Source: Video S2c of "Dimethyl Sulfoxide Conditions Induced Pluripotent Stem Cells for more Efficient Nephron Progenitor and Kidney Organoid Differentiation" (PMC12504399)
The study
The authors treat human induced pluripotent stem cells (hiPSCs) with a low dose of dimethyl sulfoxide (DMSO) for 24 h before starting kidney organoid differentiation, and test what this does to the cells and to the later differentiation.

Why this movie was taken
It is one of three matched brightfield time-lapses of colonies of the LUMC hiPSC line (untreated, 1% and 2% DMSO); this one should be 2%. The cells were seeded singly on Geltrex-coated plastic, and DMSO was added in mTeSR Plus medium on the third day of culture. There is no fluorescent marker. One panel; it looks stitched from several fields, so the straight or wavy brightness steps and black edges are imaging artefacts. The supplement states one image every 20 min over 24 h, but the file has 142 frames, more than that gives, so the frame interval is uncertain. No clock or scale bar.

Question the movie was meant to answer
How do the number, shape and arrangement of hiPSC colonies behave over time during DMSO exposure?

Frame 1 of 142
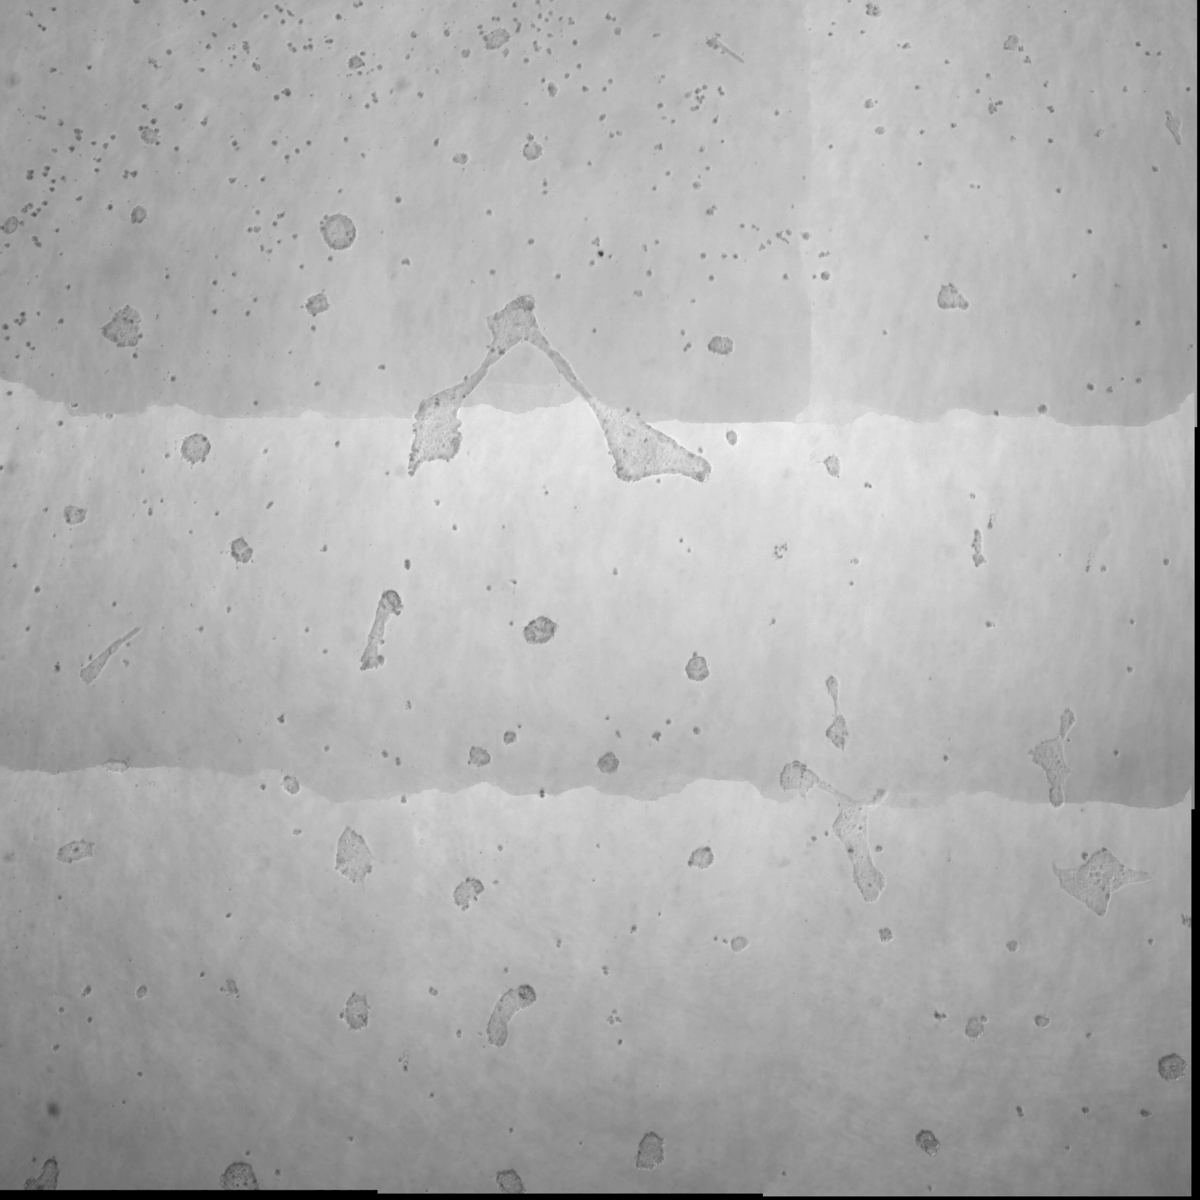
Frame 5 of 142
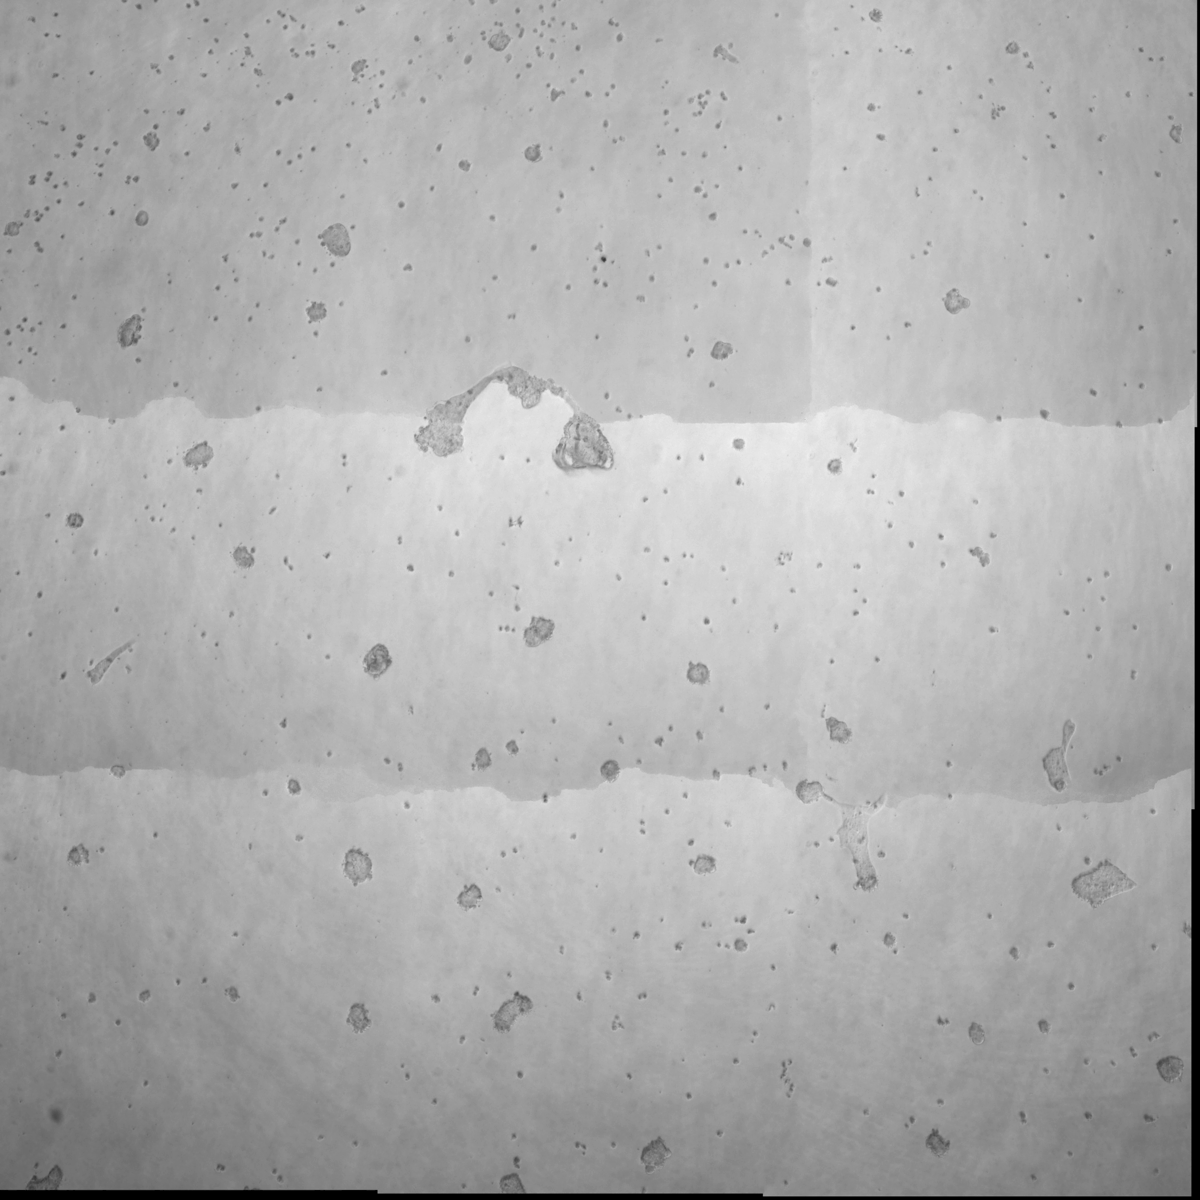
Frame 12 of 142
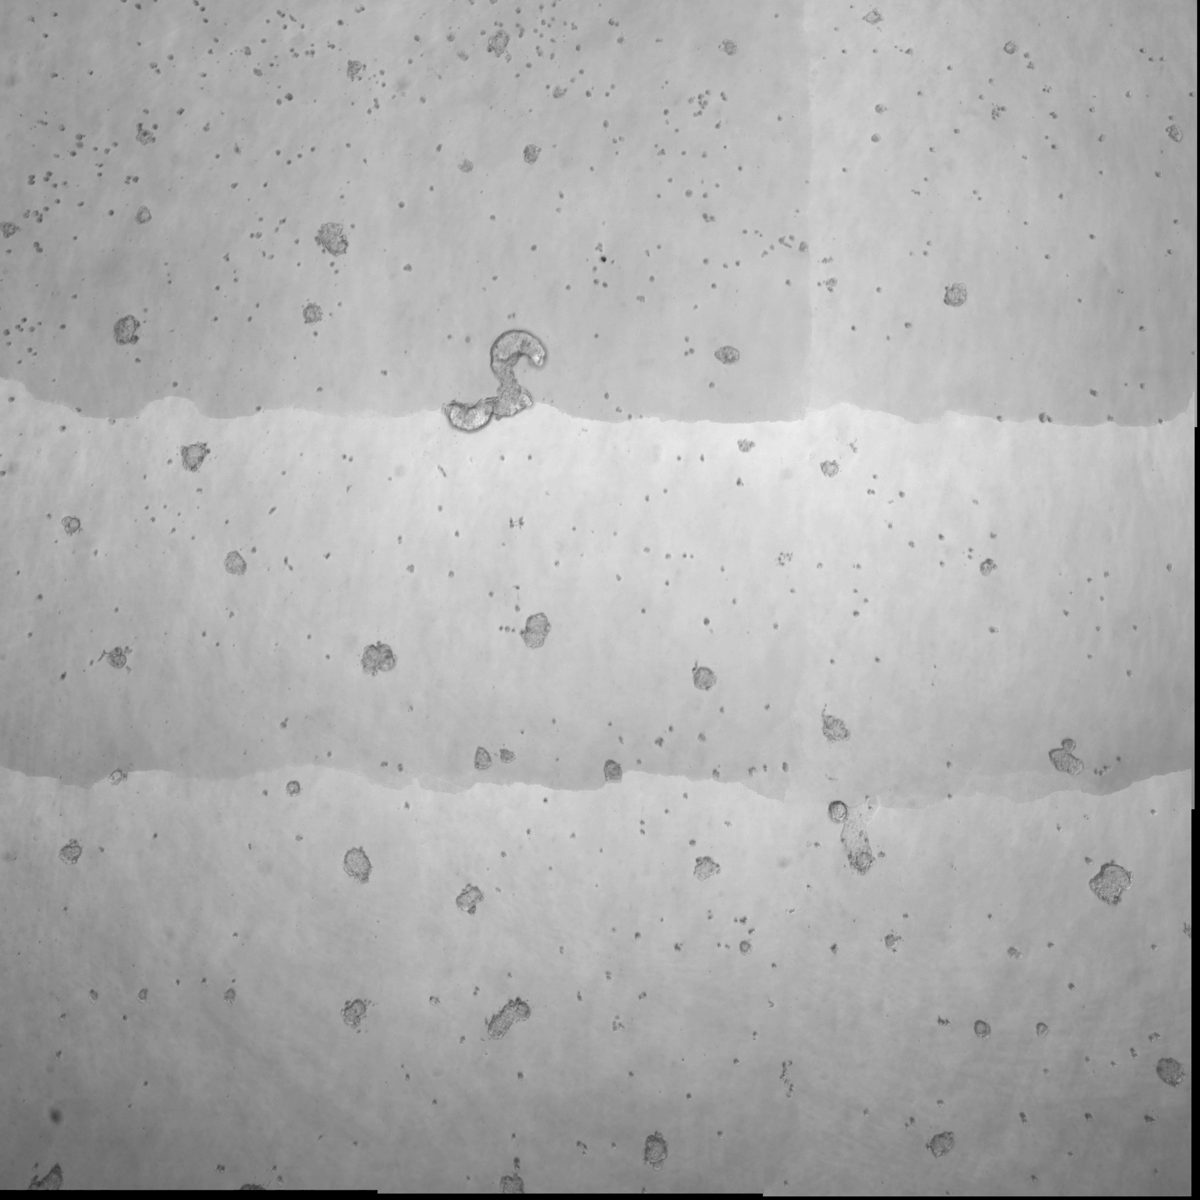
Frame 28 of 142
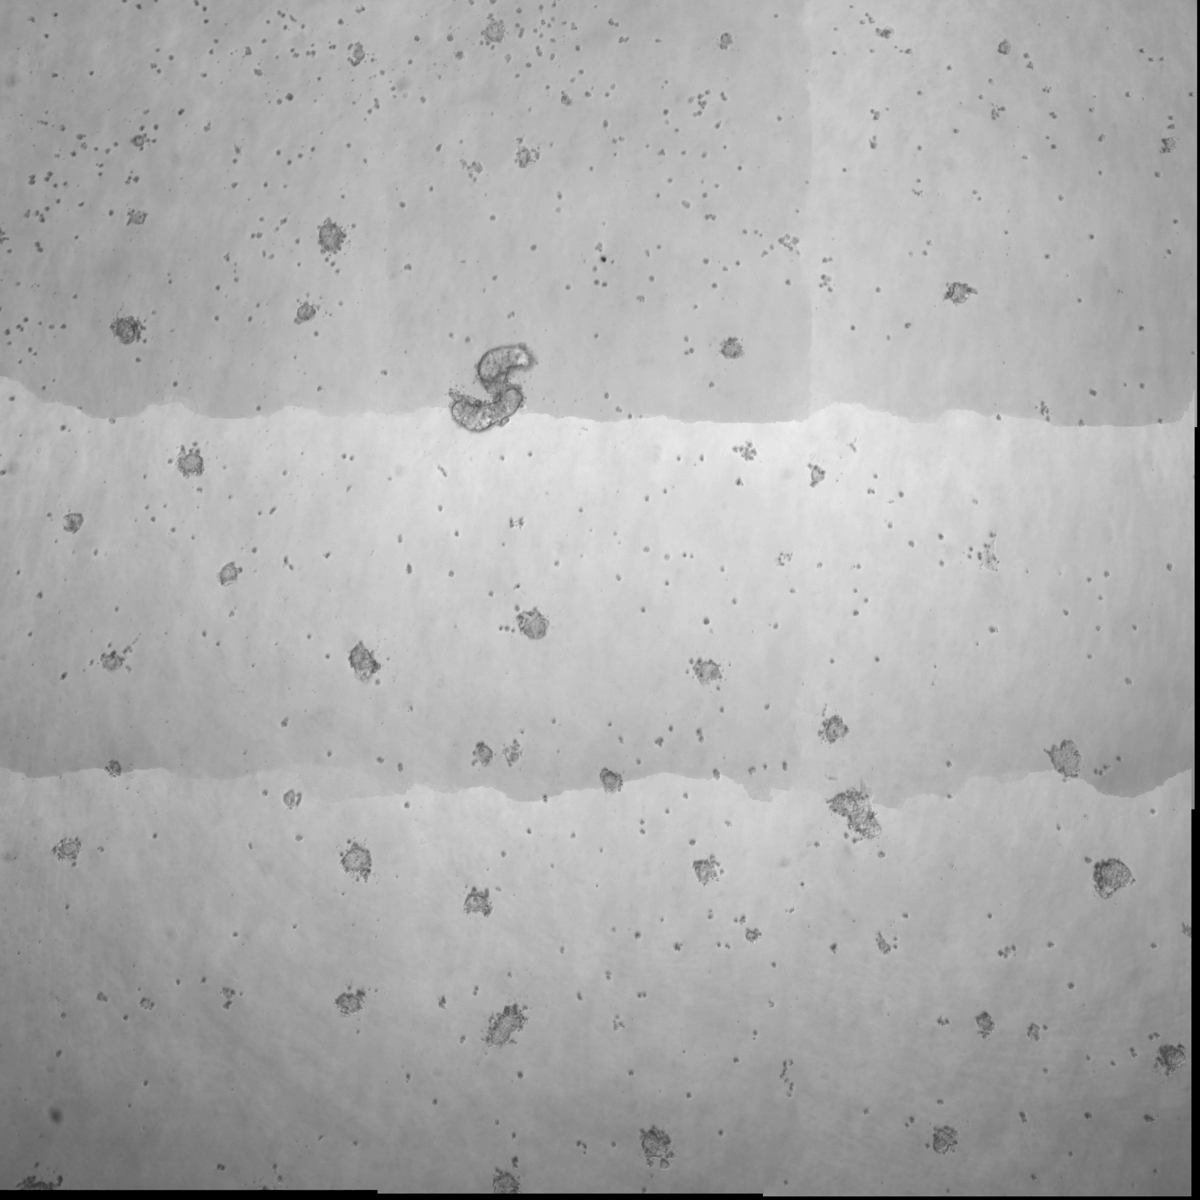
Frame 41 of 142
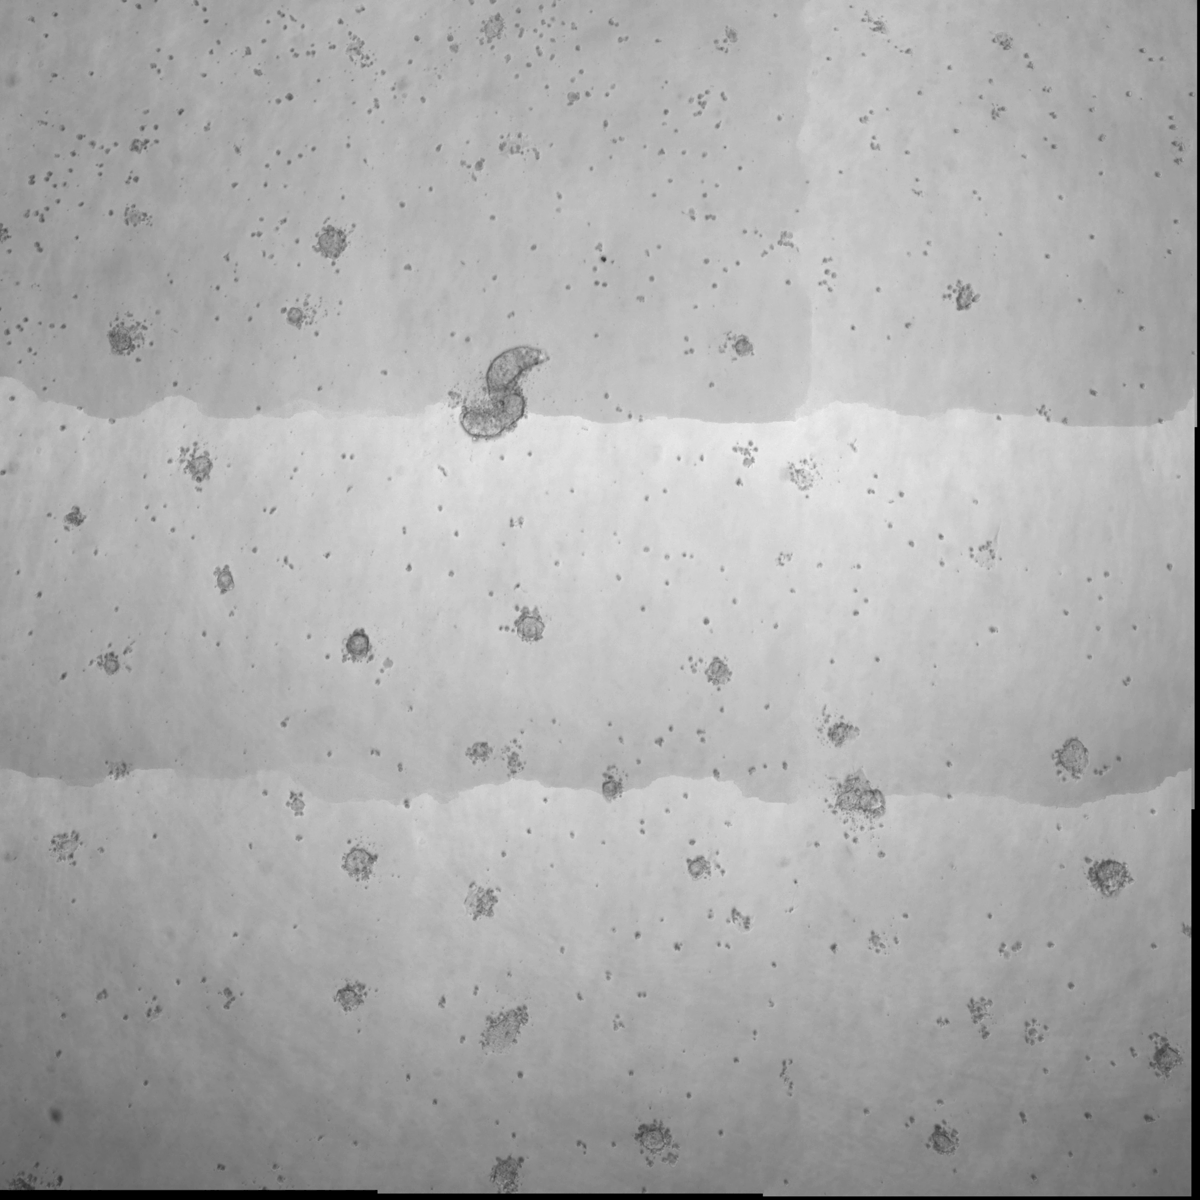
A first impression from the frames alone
Tissue bridges outlast the grip on the matrix, so whole sheets are peeled off and reeled together. Seen: the outer sheets fold, detach and are drawn against the apex while the narrow bridges stay continuous; between frames 5 and 9 the wide inverted V becomes one compact chain. Inference: stress should be highest in the narrow bridges, yet the broad adhesions fail first, so the balance has moved strongly toward junction strength or matrix grip has dropped. This separates loss of integrin adhesion from loss of cell-cell adhesion at the start of exposure, whereas later loosening at the rims looks like the opposite.

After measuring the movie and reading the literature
Shrinking stem-cell colonies sometimes peel, sometimes snap
In the movie thought to show 2% DMSO, one V-shaped stem-cell colony peels off the dish and crumples without breaking its two narrow bridges, but bridges in matched movies of treated cells can also snap, so this event does not show that cell-to-cell grip generally beats grip on the dish.

The event is real, but it is one colony. Tests that its explanation needs are missing: force, junction or adhesion imaging in the first frames, bridge widths, a bridge survey in untreated wells, and an osmolarity control. No tool calls remain, and doses rest on file order.

In frame 1 three flat sheets joined by two narrow bridges form an inverted V. By frame 2 the right sheet and the apex have curled from their free edges; by frame 8 the colony is a crumpled chain with both bridges continuous. Pad-to-pad distance falls from 211 to 98 px. Drift and splicing do not explain this, although specks move more in the first two intervals.

One detail needs correcting. The sheets are not drawn to a fixed apex: the apex sags about 70 px while the left pad holds until about frame 6. The right pad then jumps from 53 px below the apex to 32 px above it. A loose flap swinging, perhaps helped by flow, is the simpler reading (inference).

The wider claim, that junctions now outlast matrix grip, fits 3 of 4 bridged colonies examined in this movie. The fourth is ambiguous. It does not fit 5 of 6 bridges measured in the presumed 2% GFP movie, whose weakest point falls to background by frame 12 or soon after. Those six were chosen by eye, so they show that loss occurs, not how often; two fade gradually and may partly reflect defocus. At presumed 1%, one dumbbell snaps and another folds whole. Nor does survival prove strong junctions: a bridge carries little load once an anchor is loose (inference).

Early retraction is the firmer result. Segmented area in the presumed 2% GFP movie falls 37% by frame 12 and later recovers, while the untreated one dips 4% and then grows; a rising threshold exaggerates the fall. Comparable peeling was seen in 0 of 2 untreated movies, although the untreated brightfield well shows similar early speck movement.

One result went against an extra claim. Automatic counting finds 2 split colonies of 187 in the presumed 2% GFP movie and 1 of 156 untreated, with fewer fusions when treated (5 versus 25). I therefore withdraw the idea that rupture raises colony number; the paper's account of fewer mergers fits better.

The paper already plots smaller, rounder colonies and reports fewer edge protrusions, unchanged E-cadherin and lower integrin beta-5. High-traction edge adhesions in pluripotent colonies are known. What is left as new is descriptive: both failure outcomes, seen frame by frame.

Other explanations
1) Reader's version, a general shift so that junctions outlast matrix grip. For: 3 of 4 bridged colonies in this movie. Against: 5 of 6 selected bridges lost in the presumed 2% GFP movie and 1 snapped at presumed 1%. The GFP subline is a different well and line, so it is not a clean refutation. About 0.1 as a rule. 2) Handling: sheets loosened by the medium change, or flow moving a loose flap. For: curling by frame 2, when 32% of specks had moved; 66 px overshoot at frames 5-6; new specks at frames 3-5. Against: the untreated well has similar or greater speck movement (58% stay at frames 1-2) and the same medium change by the Methods, yet no comparable peeling. About 0.1 as the main cause; it may contribute to the swing. 3) Osmotic or solvent shock without a specific adhesion change. For: onset by frame 2. Against: nothing decisive; no osmolarity control. About 0.15. 4) Stitching or drift: below 0.02.

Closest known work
Nearest opened: the source paper PMC12504399 (passages and two figures): same cells and treatment, same rounding and loss of edge protrusions. Left as new: the frame-by-frame description of one whole colony peeling with bridges intact, and of bridges lost in others. PMC6802214 (opened, passages): pluripotent colonies are held at their edges by large adhesions with integrin beta-5, a contractile actin fence and high traction; no DMSO and no peeling in the passages read. Abstract only, not opened: PMC5428320 (E-cadherin block in hiPSC colonies), PMC11961693 (weakened matrix adhesion folds fly epithelium, cadherin opposing), PMC13274700 (fibroblast sheets contract on detaching), PMC4320104 (DMSO on human ES cells).

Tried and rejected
Withdrawn: that bridge rupture adds to the colony count. The automatic count speaks against it: in the presumed 2% GFP movie components fall from 216 to 200, with 2 of 187 first-frame colonies split at the end versus 1 of 156 untreated; at frame 5 the untreated has more splits (3 versus 1), at frames 2-3 fewer (1 and 2 versus 3 and 4). Fused components are 5 treated versus 25 untreated, which supports the paper's fewer-mergers account. The automatic count can miss thin bridges, so it does not show equal rupture either. Withdrawn: that pad ends stayed in place during rupture; this was not measured. Withdrawn: the Y-shaped colony as a clear case of an intact bridge. Failed: brightfield outlining and the first registration script, which returned nothing. Positive control for the connectivity measure: a dumbbell that fuses goes from 0.59 to 1.00. Searches gave no direct match among titles and abstracts returned.

